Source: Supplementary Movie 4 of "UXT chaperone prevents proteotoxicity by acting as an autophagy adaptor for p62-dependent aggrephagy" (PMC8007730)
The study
The authors examine UXT, a prefoldin-like protein, and the autophagy receptor p62 in the handling of protein aggregates. In Xenopus tropicalis they inject RNA for GFP-tagged mutant human SOD1, linked to familial ALS, into the two dorsal blastomeres that give rise to the central nervous system, then test motor function.

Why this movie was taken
It records touch-induced swimming of the same animals at two ages, in connection with SOD1(A4V) expression. Each animal is alone in a well of a 24-well plate, filmed through a dissection microscope and touched on the tail with a plastic microloader tip. Left panel: day 2 (stage 28). Right panel: day 4 (stage 43). A heading above the panels names a response category and changes during the film; the scoring scale is normal, reduced or no response. No fluorescence is shown. It is unsure whether every clip is an SOD1(A4V) animal or some are controls. No clock or scale bar is visible in the frames seen; playback speed is not stated.

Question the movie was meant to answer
How does each animal respond to touch at the two ages, and does the response differ between them?

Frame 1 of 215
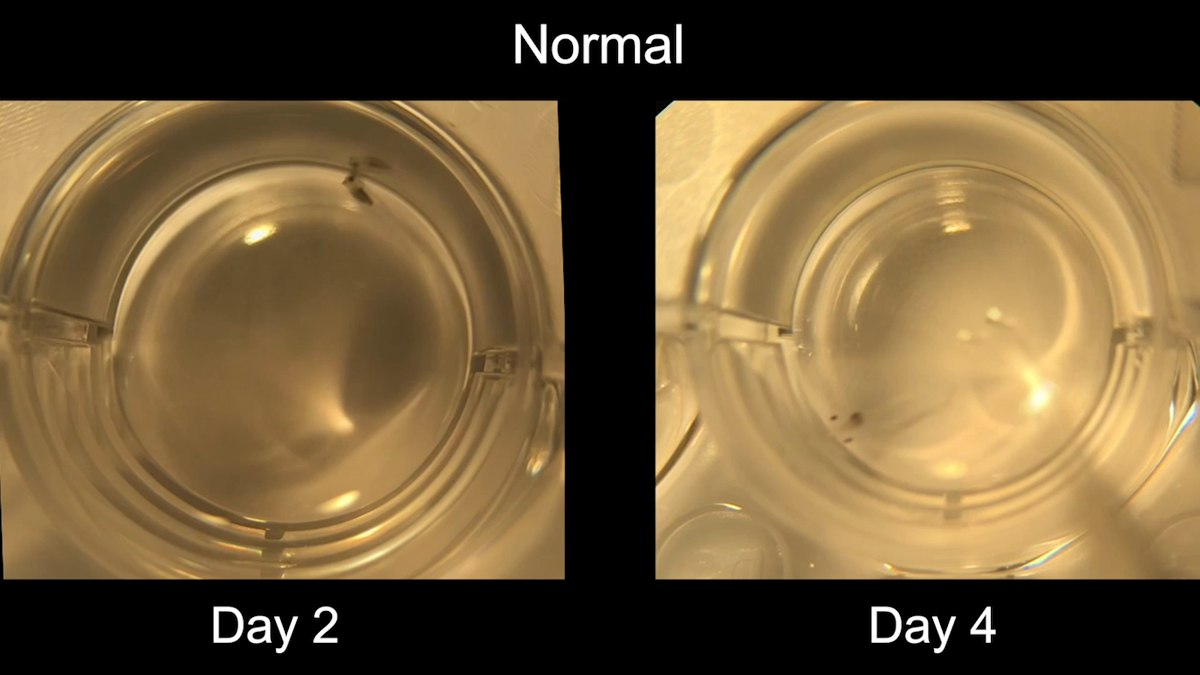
The system is the touch-to-swim reflex of the young *Xenopus tropicalis* tadpole. From other work in *Xenopus*, touch on the trunk or tail excites Rohon-Beard sensory neurons in the skin. They drive spinal interneurons, and a rhythm-generating circuit then fires motor neurons on the left and right sides alternately. The segmented myotomes contract in turn, bending waves run toward the tail, and the animal swims away. Around stage 28 this circuit is only just able to move from simple flexions to swimming; by stage 43 the tadpole normally swims freely.

The experiment tests whether this output holds up with age. Mutant SOD1(A4V) misfolds and aggregates, and could impair motor neurons as it accumulates, though a weak response alone could also come from sensory, interneuron or muscle faults. The heading scores this first pair "Normal"; whether it carries SOD1(A4V) is not stated.

A single frame cannot show movement. The day 2 animal is a small, dark body against the well wall, probably doubled by its reflection. The day 4 animal lies near the opposite edge, its pigmented head features, probably the eyes, standing out while the rest of its body is nearly transparent. No touch or response can be identified yet, so this is the starting point.

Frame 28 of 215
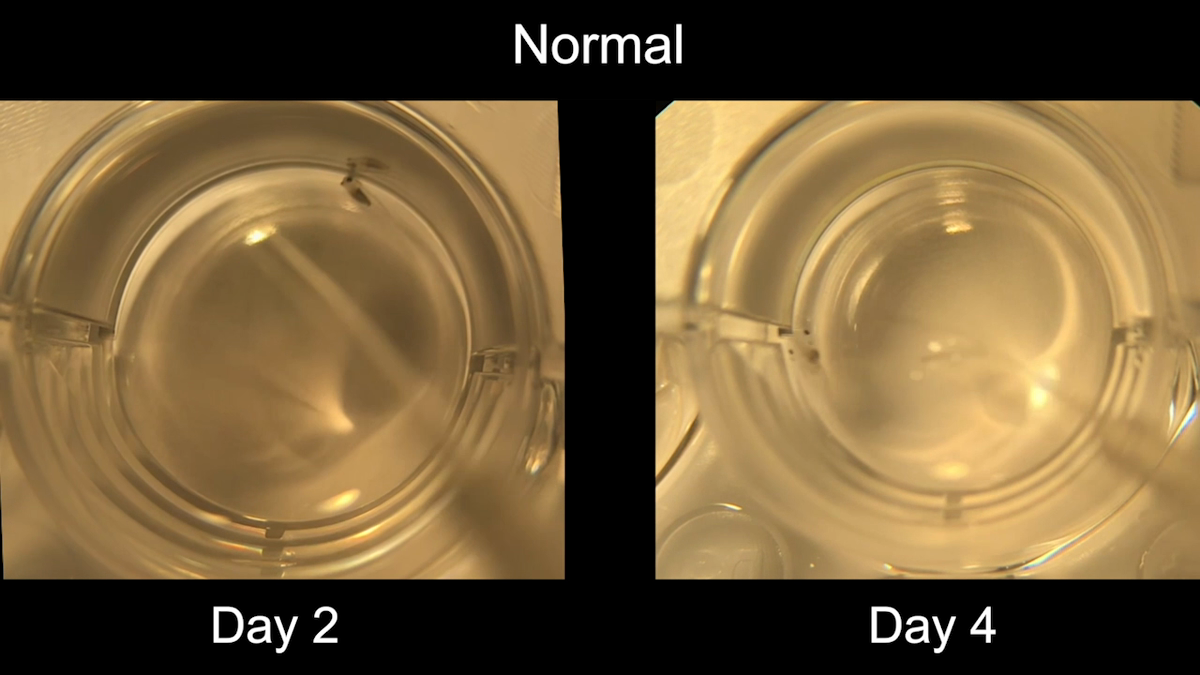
The day 4 tadpole makes a brief swimming movement of its own along the wall, while the day 2 animal is still waiting for its stimulus. The older animal's nearly transparent tail casts a faint shadow behind the head. As the probe passes over it and is drawn away, the tail stays nearly straight. Then it curls into a strong bend, the head swings round and shifts along the wall, and the tail lies straight again at a new angle, all within about four frames. Because no probe is beside it at that moment, the myotomes most likely produced the bend, either spontaneously or as a late answer to the passing probe. It then pauses, and later creeps on as the probe returns. In all it covers about a quarter of the well's width.

Such a short bout suggests that the spinal circuit drives the muscle briefly and then falls silent. In hatchling *Xenopus*, swimming usually stops when the head bumps into a solid support (PMC8699619), so the wall may be cutting the bout short. The last creep could also be stirred water, because no further tail bend can be made out.

The day 2 animal keeps almost the same place and posture as the probe enters late and swings toward it without visibly reaching it. Its stillness is a resting baseline, not a failed response.

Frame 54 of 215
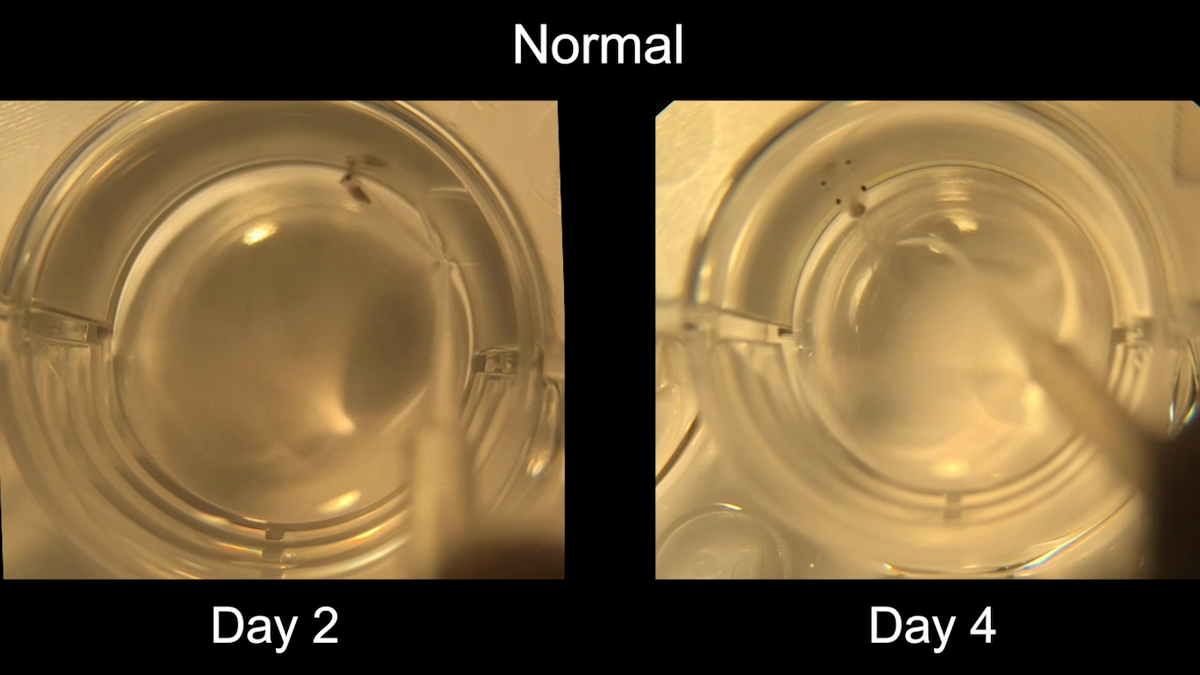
The day 4 tadpole now travels along the well wall for longer than before, but how much of this is its own swimming is uncertain. Its paired, pigmented eyes, doubled by reflection in the wall, lead the body around about a quarter of the rim. It moves about four times faster in the first half of this stretch than in the second, and ends almost at a halt. Left and right myotomes driven alternately by spinal motor neurons would give such headfirst travel, and *Xenopus* swimming is known to slow down and stop by itself (PMC8699619).

The probe, however, sweeps through the well in the same general direction over the same frames, so water dragged along with it could carry the animal too. The tail, now visible behind the trunk as a thin curved line, trails with a bend near its end but shows no clear left-right alternation. Unlike the tail bend made earlier with the probe away, this travel is therefore only probable swimming. The probe ends close behind the head and trunk, with no contact resolved.

The day 2 animal keeps its place and posture while the probe sweeps toward it and its tip comes near. Moving water nearby evokes no visible response, but without clear contact its touch reflex is still untested.

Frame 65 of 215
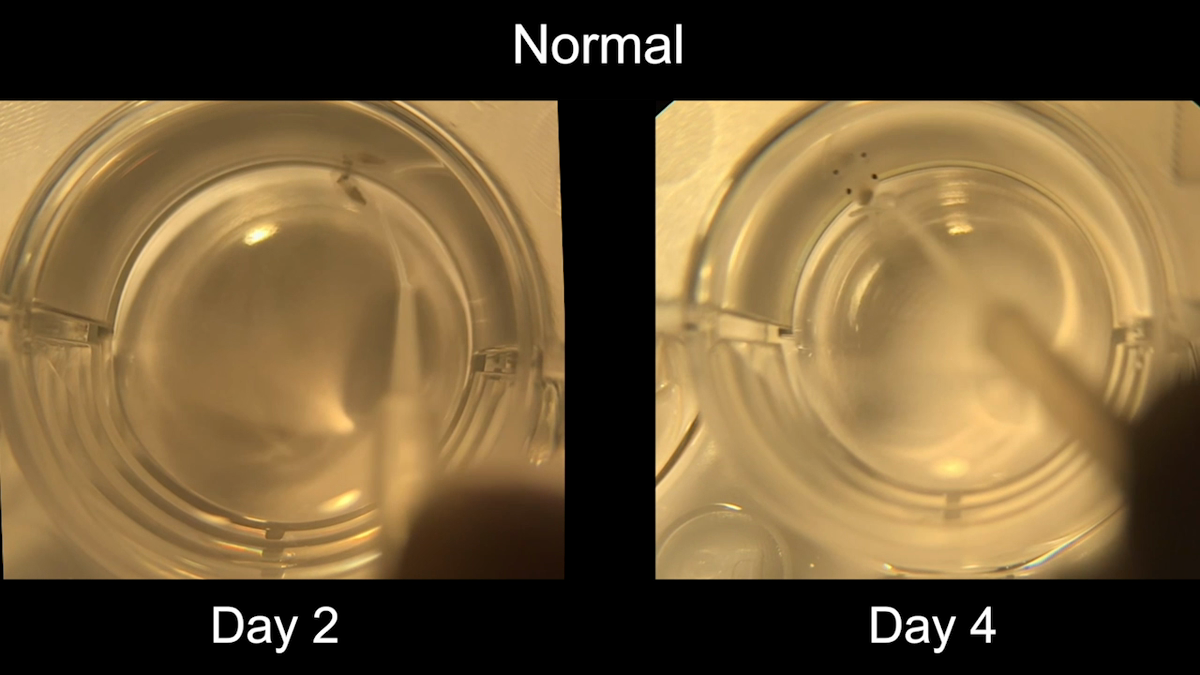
The day 4 tadpole has nearly stopped against the wall. Its paired eyes and the darker trunk behind them make only a small shift together along the rim, about half the spacing between the eyes, with no new swimming bout. The probe meanwhile advances until its fine tip lies beside the trunk just behind the head. This is the closest approach so far, though contact is still not certain. The small shift could be a weak flexion of the myotomes, the tail end of the earlier travel, or a passive nudge from the probe or moving water. The lack of a bout here is not yet a failure: in hatchling *Xenopus*, swimming starts roughly a tenth of a second after trunk skin stimulation, with a delay longer and more variable than a simple reflex (PMC6292811), and firm contact may not have happened.

The day 2 animal keeps its place and posture as the tip bends in beside it. Its lack of response cannot yet be read as failure of the sensory, spinal or muscle steps, because contact is not resolved. The "Normal" score therefore still rests on a response not yet seen in that animal.

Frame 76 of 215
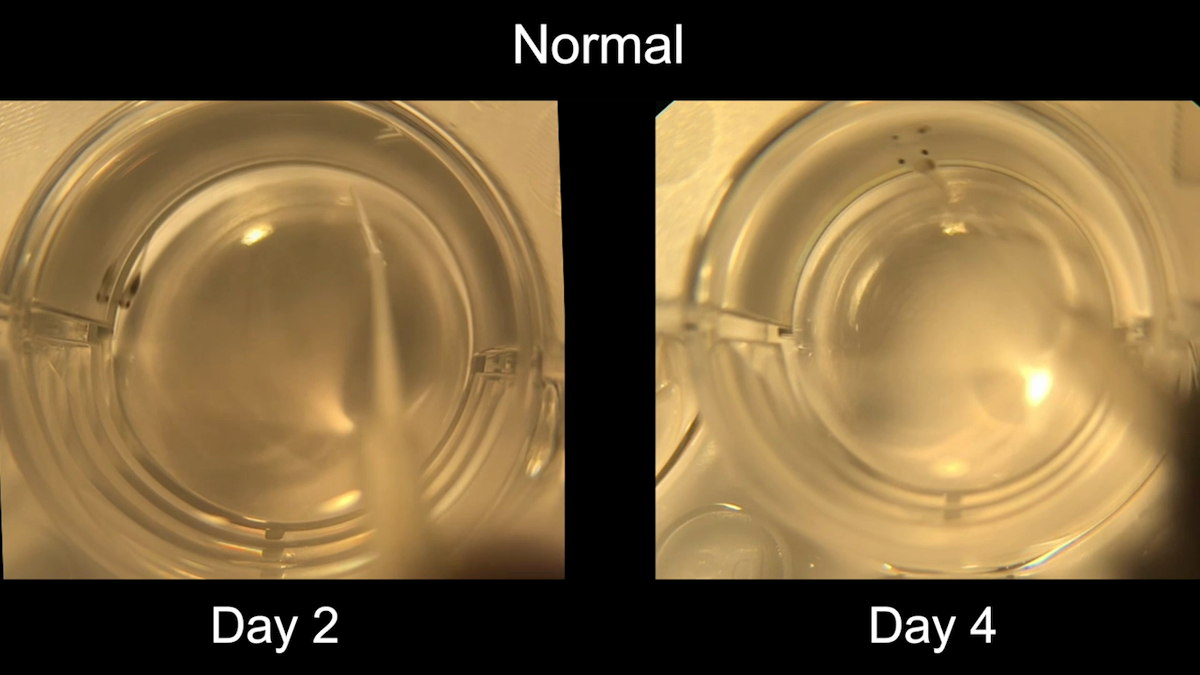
The day 2 animal now gives a clear swimming response, which supplies the evidence missing behind its "Normal" score. With the probe tip at the rear of its trunk, it swings its body round within one or two frames and follows the wall for about a quarter of the rim. Trunk and tail bend in curves as it goes; it moves fast at first and nearly stops by the end. The probe stays behind, so the animal propels itself rather than being pushed. At this age its spinal circuit can evidently turn a stimulus into sustained output from motor neurons to myotomes, not just a single flexion. Touch is the likely trigger, because the tip arrives just before the response. The slowing probably reflects a short episode running down, with wall drag contributing. As it stops, its pigmented eyes and slender tail become clear.

The day 4 tadpole shifts about two eye-spacings along the rim. Most of this comes as one abrupt step while the tip is close behind its trunk. It then stays put as the probe withdraws. The sudden step suggests a brief touch-evoked flexion or bout, but a nudge from the tip in the same direction cannot be excluded. It is much weaker than the day 2 escape, yet one such step does not measure motor capacity.

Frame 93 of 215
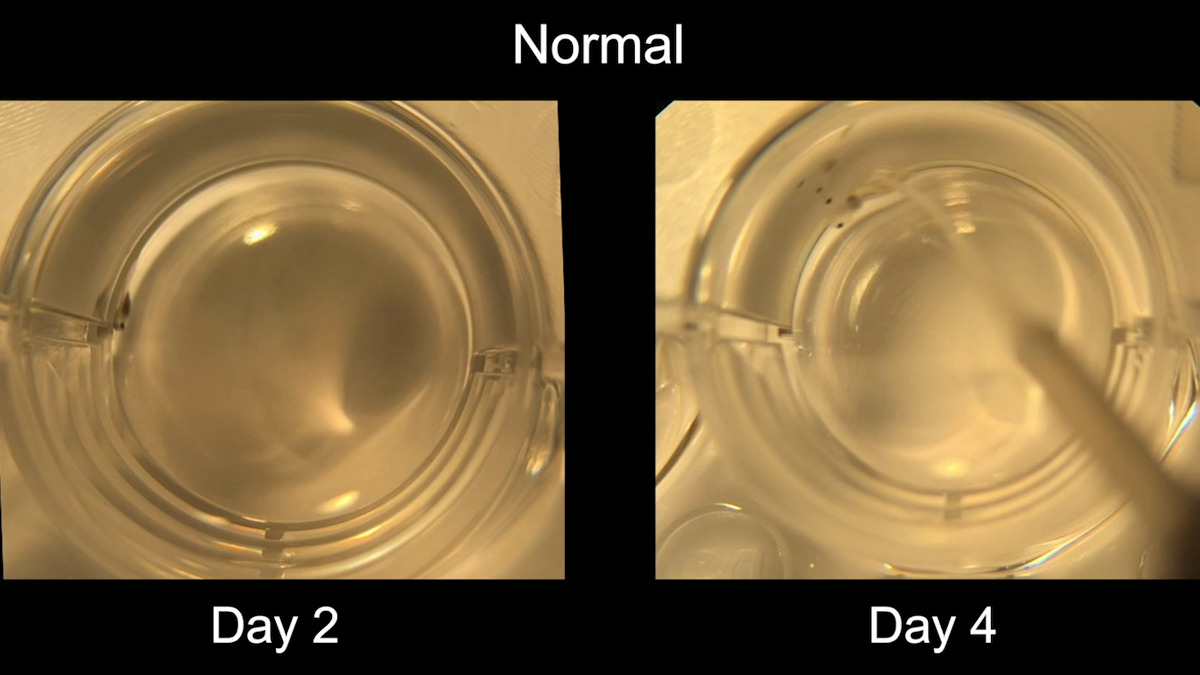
The day 4 tadpole now turns and heads back along the wall the way it had come, and this move is hard to blame on the probe. While the probe is drawn back to the far side of the well, the head swings round until the eyes point the other way. The eyes and dark trunk then travel headfirst for one to two eye-spacings. A push is unlikely with no tip beside it, and a turn of the head needs stronger contraction on one side than the other. A brief swimming bout probably accounts for it, either spontaneous or triggered by an earlier contact or stirred water. The animal then only drifts slowly, by about another eye-spacing, as the probe returns with its fine tip approaching from the tail side; contact is still not resolved.

The day 2 animal has finished its swim and now only creeps along the wall, by roughly half a body length, continuing after the probe has left. This slow, smooth drift differs from its earlier fast departure. Residual water flow could carry it, or gliding driven by beating cilia on the skin, which *Xenopus* embryos of this age are known to have. It therefore need not reflect motor neuron output.

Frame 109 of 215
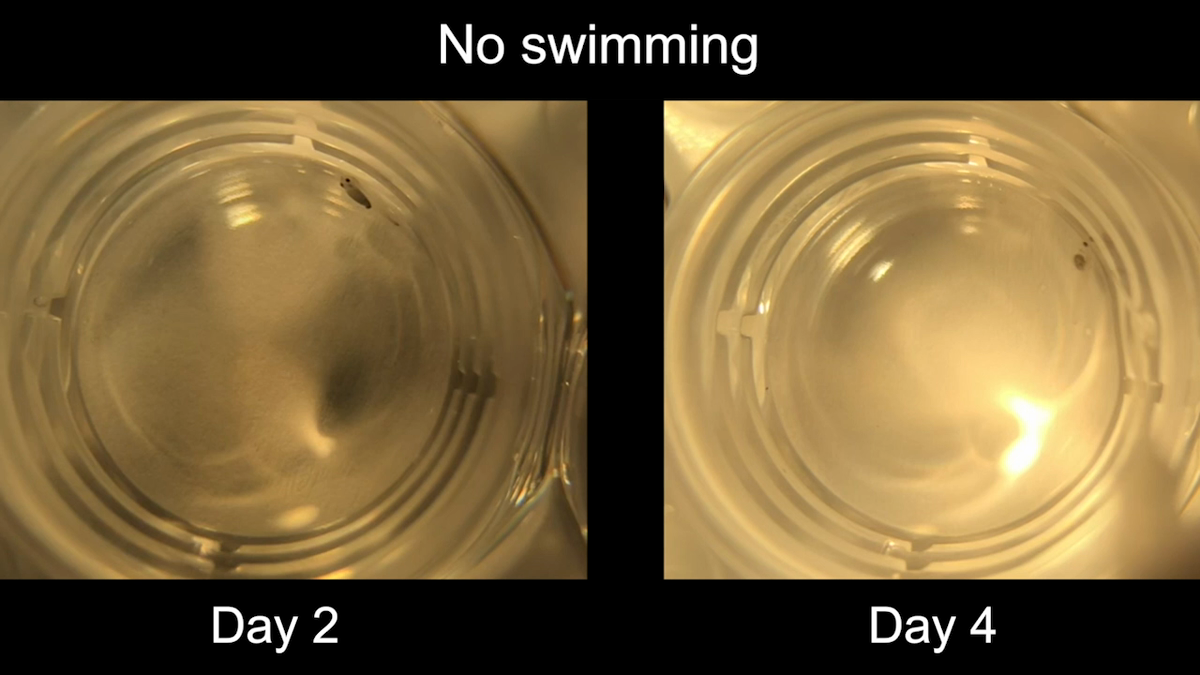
The movie moves to a new pair scored "No swimming", so the change in position since the last frame is not locomotion. The question is now whether touch fails to produce swimming. No touch is visible yet, so both animals are at rest and the score is still a label, not an observed failure.

The day 2 animal holds a fairly straight posture near the wall, with pigmented eyes, a dark trunk and probably a nearly transparent tail. Those eyes suggest a stage somewhat later than 28, because eye pigment is known to appear later. The day 4 animal shows its eyes and darker trunk. Neither lacks a formed head and trunk, so gross loss of the body would not explain immobility.

If SOD1(A4V) is present, impaired motor neurons are one possible cause. Dorsal blastomeres are also known to contribute to somites and notochord, so a muscle defect would remain possible too.

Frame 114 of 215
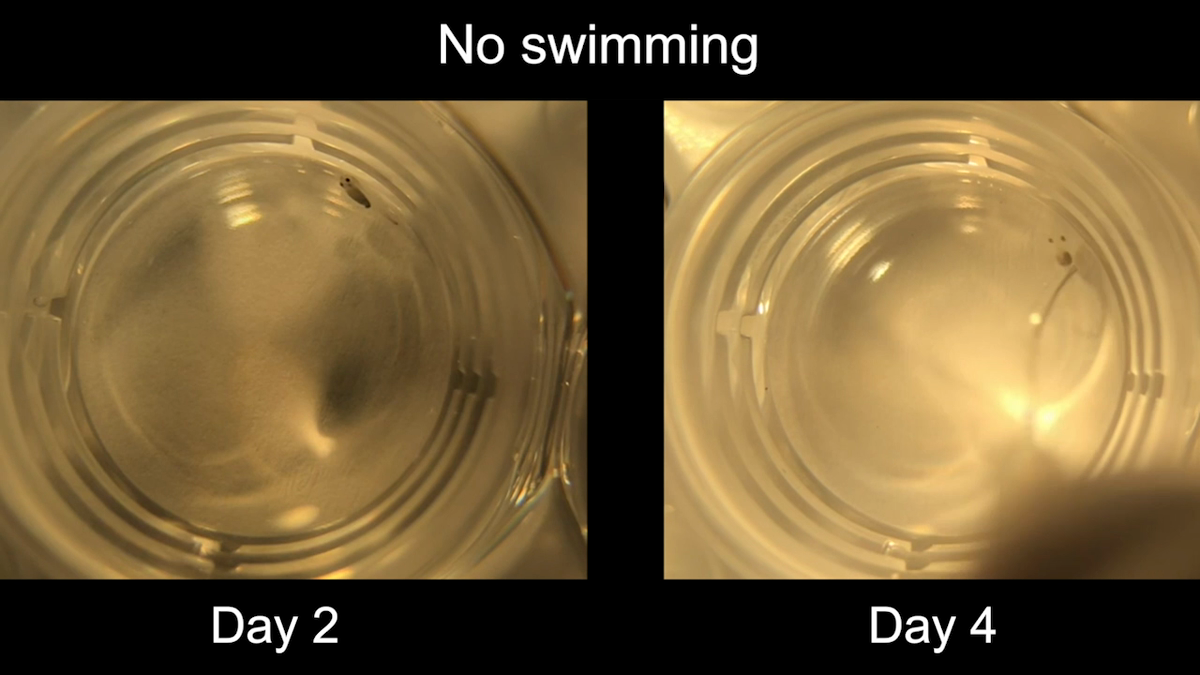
The day 4 animal is now tested, and so far it shows no swimming. It stays in place at the wall while the probe comes in. Once the fine tip lies against the side of its dark trunk, the head and trunk shift away from the wall by only about one eye-spacing, in the same direction as the sweeping tip. Its two eyes, nearly overlapping before, now separate, so the body has rolled or turned. This is most simply a passive push, although a weak flexion of the myotomes cannot be excluded.

Contact is therefore likely here, on the trunk rather than clearly on the tail. Without a swimming bout, the block could lie in sensory neurons, spinal circuit, motor neurons or muscle. Being turned so easily also hints at weak postural tone or righting, but one brief moment cannot establish that.

The day 2 animal keeps its place and posture with no probe in its well, so its stillness is still only baseline.

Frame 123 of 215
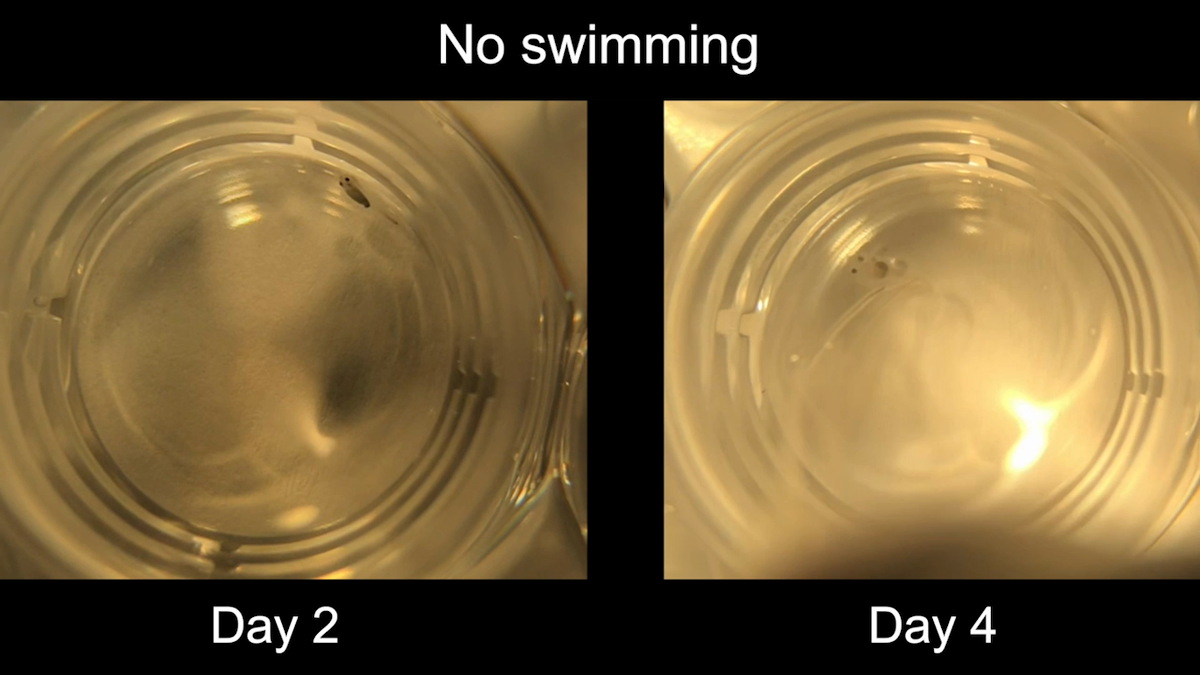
The day 4 tadpole is carried about half the width of the well without showing a swimming bout of its own. Its eyes and dark trunk keep pace with the sweeping probe, whose fine tip stays beside or just behind the trunk. The animal slows when the tip slows and speeds up when it speeds up, so the likely driver is the probe and the water it drags. The body also turns until the head leads, as expected when it is pushed from behind. A weak myotome contraction could be hidden in the faster final stretch, and tail beats are not resolved.

This strengthens the passive reading: prolonged, probably repeated contact does not make the animal escape ahead of the tip, as the "Normal" day 2 animal did. The failure could still be sensory, spinal, neuromuscular or muscular, and SOD1(A4V) toxicity in motor neurons remains only one candidate.

The day 2 animal is unchanged and untested.

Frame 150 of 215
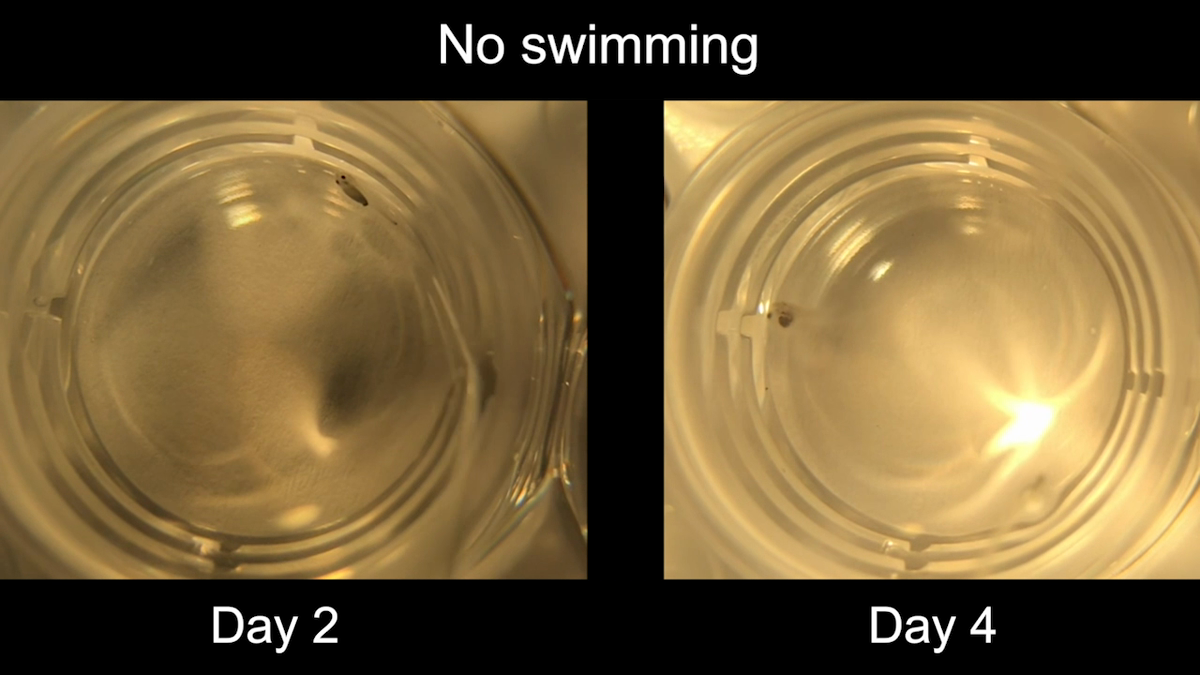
The day 4 tadpole comes to rest against the wall without showing a swimming bout. After the probe withdraws, the eyes and dark trunk travel on together, but each step is shorter than the last until the animal almost stops. This smooth run-down is what residual water flow would give, and it supports the passive reading. A brief, weak bout hidden in the first stretch cannot be excluded. Once at the wall, the body turns slightly and makes no renewed effort, so no spontaneous drive to the myotomes is evident either.

The probe now enters the day 2 animal's well, but the animal has not yet been touched. When the tip can be made out behind the animal, it still lies more than half a body length beyond the faint tail tip, and it then starts to withdraw. The animal keeps its straight posture and only creeps headward by about one-twentieth of its dark trunk's length, as slight water flow or ciliary gliding could produce. Its stillness is therefore still baseline and says nothing about sensing, spinal output or muscle.

